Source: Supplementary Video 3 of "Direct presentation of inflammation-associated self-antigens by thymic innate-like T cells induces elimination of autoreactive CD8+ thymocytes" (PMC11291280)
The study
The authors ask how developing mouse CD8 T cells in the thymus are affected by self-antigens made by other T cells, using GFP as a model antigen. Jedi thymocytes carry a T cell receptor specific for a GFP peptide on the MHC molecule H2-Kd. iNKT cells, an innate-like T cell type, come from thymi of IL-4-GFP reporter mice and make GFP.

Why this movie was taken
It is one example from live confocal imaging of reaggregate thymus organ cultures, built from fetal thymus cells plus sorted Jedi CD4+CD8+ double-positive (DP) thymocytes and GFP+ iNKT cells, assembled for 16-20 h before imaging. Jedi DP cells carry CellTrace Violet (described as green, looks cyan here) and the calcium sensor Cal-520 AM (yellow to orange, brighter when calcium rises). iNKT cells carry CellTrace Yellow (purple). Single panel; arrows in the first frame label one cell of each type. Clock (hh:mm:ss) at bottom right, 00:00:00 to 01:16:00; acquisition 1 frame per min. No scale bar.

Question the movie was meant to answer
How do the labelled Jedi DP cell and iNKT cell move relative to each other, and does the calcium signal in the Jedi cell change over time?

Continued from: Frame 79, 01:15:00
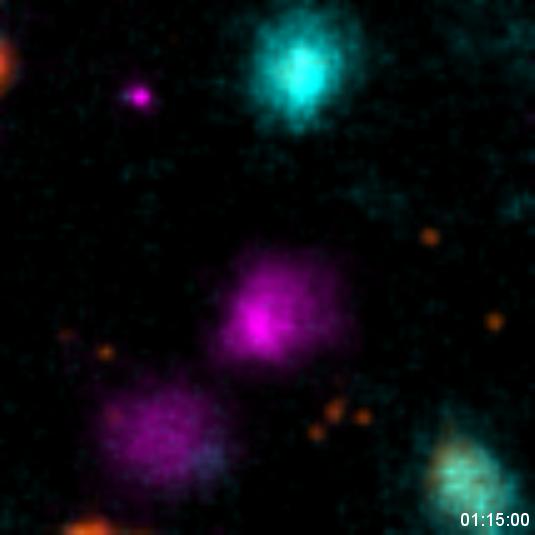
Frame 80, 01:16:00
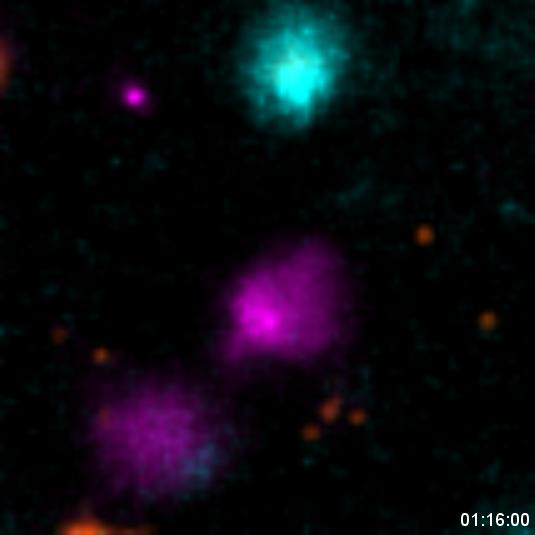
The Jedi thymocyte leaves the imaged volume, going beyond the field edge or out of the focal plane, so the encounter ends with the pair apart. At 75 min most of its body was still visible; a minute later only a trace of CellTrace Violet haze may remain at that edge. Vanishing that fast needs roughly another cell diameter of travel, which fits the brisk crawling since 72 min. Specks across the field shift only slightly, in the opposite direction, so stage drift did not carry it off.

The iNKT cell does not follow. It stays near the stationary CellTrace Yellow-positive cell and broadens on one side, remaining active without translocating.

The thymocyte's calcium was at or slightly below its level before first touch when last seen, though whether that level is true rest is unknown. The firmest evidence remains the steep rise at first touch and the fluctuating elevation through contacts up to 29 min. That fits TCR recognition of GFP peptide on this iNKT cell, while later contacts with little or no response suggest signalling became weaker or intermittent. The thymocyte's eventual fate, deletion or diversion, lies beyond this movie.

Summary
The Jedi DP thymocyte tests its TCR by crawling and touching other cells, and Cal-520 reports the resulting calcium. It starts apart from the iNKT cell with modest calcium (0-2 min). First touch at about 5 min is followed by a steep rise by 7 min, probably store release and Orai entry triggered by GFP peptide on H2-Kd. The cells then keep remaking a mobile, kinapse-like contact: they swap flanks at 11-14 min, stretch and re-engage at 14-18 min, and pull away from the stationary CellTrace Yellow-positive cell by 31 min. Calcium stays raised but fluctuating to a peak near 29 min, then drops to about its starting level at 30-32 min while the cells remain attached, and rises modestly again by 38 min. From about 39 to 49 min the pair is largely out of focus, though faint haze of both dyes stays together. A probable same pair returns at 51-52 min with raised calcium, which is back to about the starting level by 57 min. It stays there, or slightly below, while the cells separate at 60 min, rejoin at 67-69 min and part at 72 min. The thymocyte then crawls away, leaving view by 76 min.

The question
The movie answers the question well for the first encounter and partly after it. The cells approach (0-2 min), touch at 5 min, and Cal-520 in the Jedi cell rises steeply by 7 min, to at least twice its starting level against CellTrace Violet. They stay together through repeated contacts (10-38 min), with calcium raised but fluctuating to 29 min, near its starting level at 30-32 min and modestly raised at 38 min. After the out-of-focus gap, a brief elevation at about 52 min fades by 57 min, and the later separation, rejoining and departure (60-75 min) bring no new rise. Cell identity is uncertain around 15-18 min and across the gap, dye overlap and saturation often hide calcium, and the starting level itself may not be rest, since the CellTrace Violet-bright neighbour shows far less Cal-520. In the companion movie with wild-type iNKT cells, a Jedi cell touches its partner with no visible Cal-520 rise, which supports a need for GFP; it is also one pair, with Cal-520 so faint that its dye loading is unproven.

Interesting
First, contact and calcium come apart. Calcium falls to about its starting level at 30-32 min with the cells attached, and contacts at 57-58 and 67-71 min bring no visible rise. In the first companion GFP movie, calcium likewise fades within minutes during contact and later rises again. Brief serial signals of about 4 min occur in positive selection [PMC8116051]; here TCR internalisation, desensitisation or limited peptide could be responsible. I am fairly sure of the uncoupling and unsure of its cause. Ratiometric calcium imaging with a surface TCR label, plus a fresh GFP-positive partner offered late, would test it.

Second, the pair moves while calcium is high, with the iNKT cell often travelling most. Its motility, not only the thymocyte's stop signal, may set how long and how often signalling occurs. I am fairly sure of the movement, less so of its role. Blocking LFA-1 or slowing only iNKT cells, while measuring calcium, would test this.

Third, the stationary CellTrace Yellow-positive cell carries a CellTrace Violet-positive patch at one edge from start to end. This could be transferred membrane, an engulfed fragment or a cell at another depth. I am confident it persists, but its nature is a guess. Z-stacks and a thymocyte-specific membrane marker would distinguish these.

